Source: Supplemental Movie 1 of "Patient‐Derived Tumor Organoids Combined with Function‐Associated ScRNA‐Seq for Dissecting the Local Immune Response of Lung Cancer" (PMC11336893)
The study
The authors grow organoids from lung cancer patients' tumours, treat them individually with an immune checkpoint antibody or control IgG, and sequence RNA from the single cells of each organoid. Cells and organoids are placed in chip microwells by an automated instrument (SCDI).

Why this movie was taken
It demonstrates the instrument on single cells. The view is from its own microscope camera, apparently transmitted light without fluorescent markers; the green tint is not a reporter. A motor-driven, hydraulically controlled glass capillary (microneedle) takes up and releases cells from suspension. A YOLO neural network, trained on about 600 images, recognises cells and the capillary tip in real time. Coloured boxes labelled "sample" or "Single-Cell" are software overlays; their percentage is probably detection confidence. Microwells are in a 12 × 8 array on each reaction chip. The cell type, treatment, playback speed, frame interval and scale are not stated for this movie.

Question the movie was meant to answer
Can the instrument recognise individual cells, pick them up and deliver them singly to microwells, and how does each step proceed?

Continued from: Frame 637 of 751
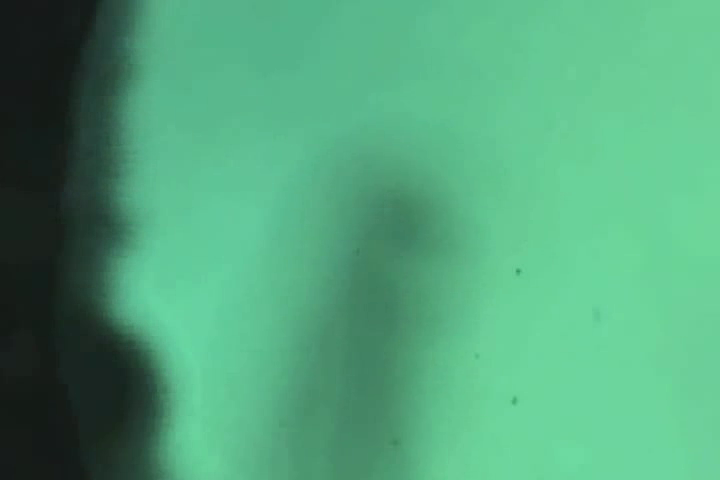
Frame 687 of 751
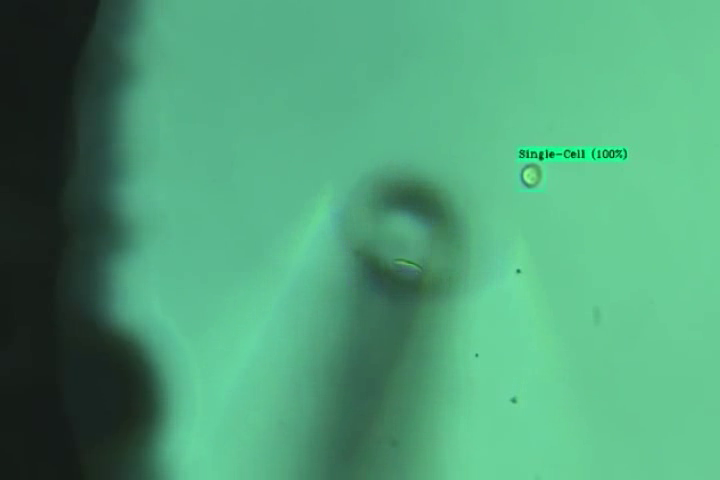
The instrument has put one stored cell into this microwell, the third clear release from the bore without an intervening pickup. The capillary settles with its mouth empty at frames 662 and 670. At 671 a bright body is inside the shaft just short of the mouth, and by 673 a round, sharply outlined cell is already beyond the far side of the rim, so a strong pulse of hydraulic outflow carried it across within about two frames. It coasts outward about two diameters more by 679, to six to eight diameters from the mouth's centre, slowing as the pulse fades. No second cell follows.

By 687 the tip blurs as it lifts, and the cell has drifted about one diameter back toward it. The wall and specks stay fixed, so stage motion cannot explain this. Fluid drawn in behind the glass fits best, with slight suction possible. The specks are probably stuck to the floor.

A thin bright crescent shows at the shaft-side rim as the tip lifts. A similar one appeared at the same place during the previous lift, and it is much narrower than the cell, so it is probably refraction at the glass or at the surface of the medium rather than a second cell.

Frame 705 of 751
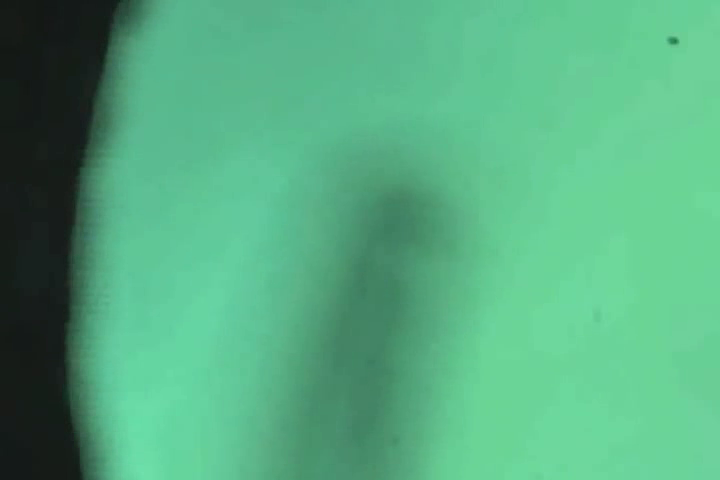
The instrument has left its last delivered cell in its microwell and moved to another that shows no recognised cell before release. As the stage starts, the cell's faint image shifts with the floor specks by about the same distance while the lifting tip stays put. This is the most direct support yet that a released cell stays with its well.

A pale patch also travels with the well from where the tip had been. It is several cell diameters across, and similar patches trailed the lifting tip in the first two wells, so it is probably a dimple or trail in the medium where the glass withdraws rather than a second cell. It gives no reason to doubt that one cell was delivered here.

The network briefly labels a dark, round body at the well's edge, probably a trapped bubble, as "Capillary", so its recognition is imperfect. An opaque partition again separates the wells, and no pickup intervenes. The new well holds one small, unboxed dark particle, probably debris, and is partly out of view.

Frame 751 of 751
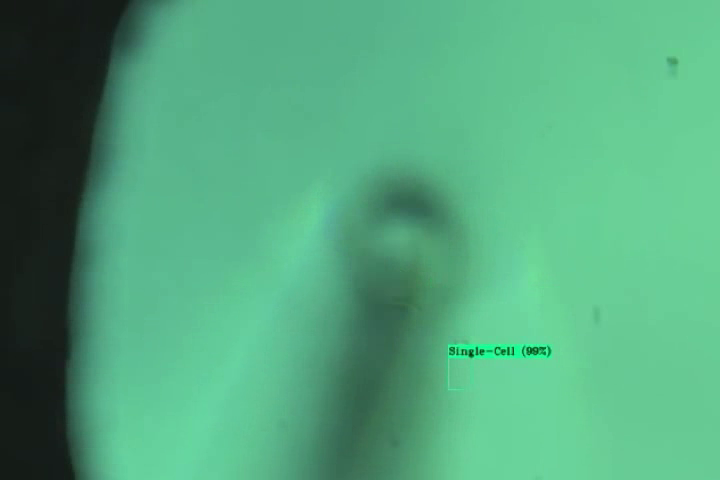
The instrument has delivered one more stored cell into this last well, the fourth clear release with no pickup in between. Rings spread around the descending tip from frame 709, probably as the glass meets the surface of the medium. The capillary then settles with its mouth empty at 728. A bright body slides down inside the shaft by 731, and at 735–736 a round, intact-looking cell is just beyond the shaft side of the rim. No second cell follows.

The cell goes on coasting outward for another two to three diameters by about 741, more and more slowly. Most of this happens while the tip is sharp and still, so the fading outflow carries it, not the glass. Only as the tip lifts does the cell turn and drift back toward it by about two diameters, repeating the earlier wells and suggesting fluid drawn in behind the glass. The dark particle on the floor stays put meanwhile.

By 751 the particle is smeared and displaced, so the stage is moving again, and the box marks a cell too blurred to see. The bright crescent on the mouth's inner rim recurs from earlier lifts and is probably optical, though older residue on the wall remains. The movie supports serial uptake and mostly one-at-a-time release, but not final occupancy of every well or viability.

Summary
Rounded, dissociated cells lie loosely on the dish, so local hydraulic inflow through a glass capillary can probably lift them; reversed flow puts them out again. In the first field, seven recognised cells disappear from the mouth in succession (frames 1–163), leaving empty sites. An eighth cell arrives at the rim during the sixth pickup (119–127) and vanishes, so one uptake may have been double. In two later fields, two cells each probably follow (189–277 and 301–381). A cell caught displaced, then faint, at 211–213 suggests transit into the bore, although the rim could have hidden some targets.

From 385 the movie shows six microwells visited in turn. Cells are seen inside the shaft before they reach the mouth at 529–531, 603, 671 and 731, with no pickup between wells, so the bore stores cells in series. They lie clear of the glass at about 453, 614, 679 and 736. Near 385 a cell is already outside and still coasting outward; the delivery at 529–557 is probable. Released cells look round and intact. They coast outward while outflow fades, then drift back as the tip lifts. Cuts separate uptake from delivery, and playback speed is unstated.

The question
The movie answers this partly. Recognition works for most round cells (frames 1, 189, 301), but a probable bubble is briefly labelled "Capillary" near 693, a dark object in the first well is boxed as a cell (399), and some boxes mark hidden or blurred cells (345, 751). Uptake is well supported by sequential disappearance (1–163), and transit is best seen at 208–221. Single release is clear in four wells: 438–453, 597–614, 670–679 and 728–736. In each, the mouth was empty beforehand and one cell emerged. Final single occupancy is not proven, because wells are partly out of view and the first well holds a second boxed object. Viability is untested.

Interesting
An extra cell moved several diameters to the rim while another was being collected (119–127). If inflow drew it in, suction can recruit passing cells and make doublets. Arrival and disappearance are certain, uptake is not; varying aspirated volume and neighbour spacing, then counting released cells, would test it.

A tapered track with two parallel edges and a hooked fragment appeared where the tip had slid (227–277), and a small crescent-edged body appeared after another pickup (339–345). Both sites were clear beforehand. The glass may be scoring the dish, or smearing material from damaged cells, which could contaminate RNA. The track is certain, its nature is not; repeating the movement without cells, and staining for DNA, would separate these.

An unboxed granular body with rounded bulges (301–381) may be a blebbing, dying cell or a small clump. If dying cells are routinely skipped, selection could bias sequenced populations. Confidence is low; annexin V, a membrane-impermeant dye and a nuclear stain, compared with network calls, would distinguish these.

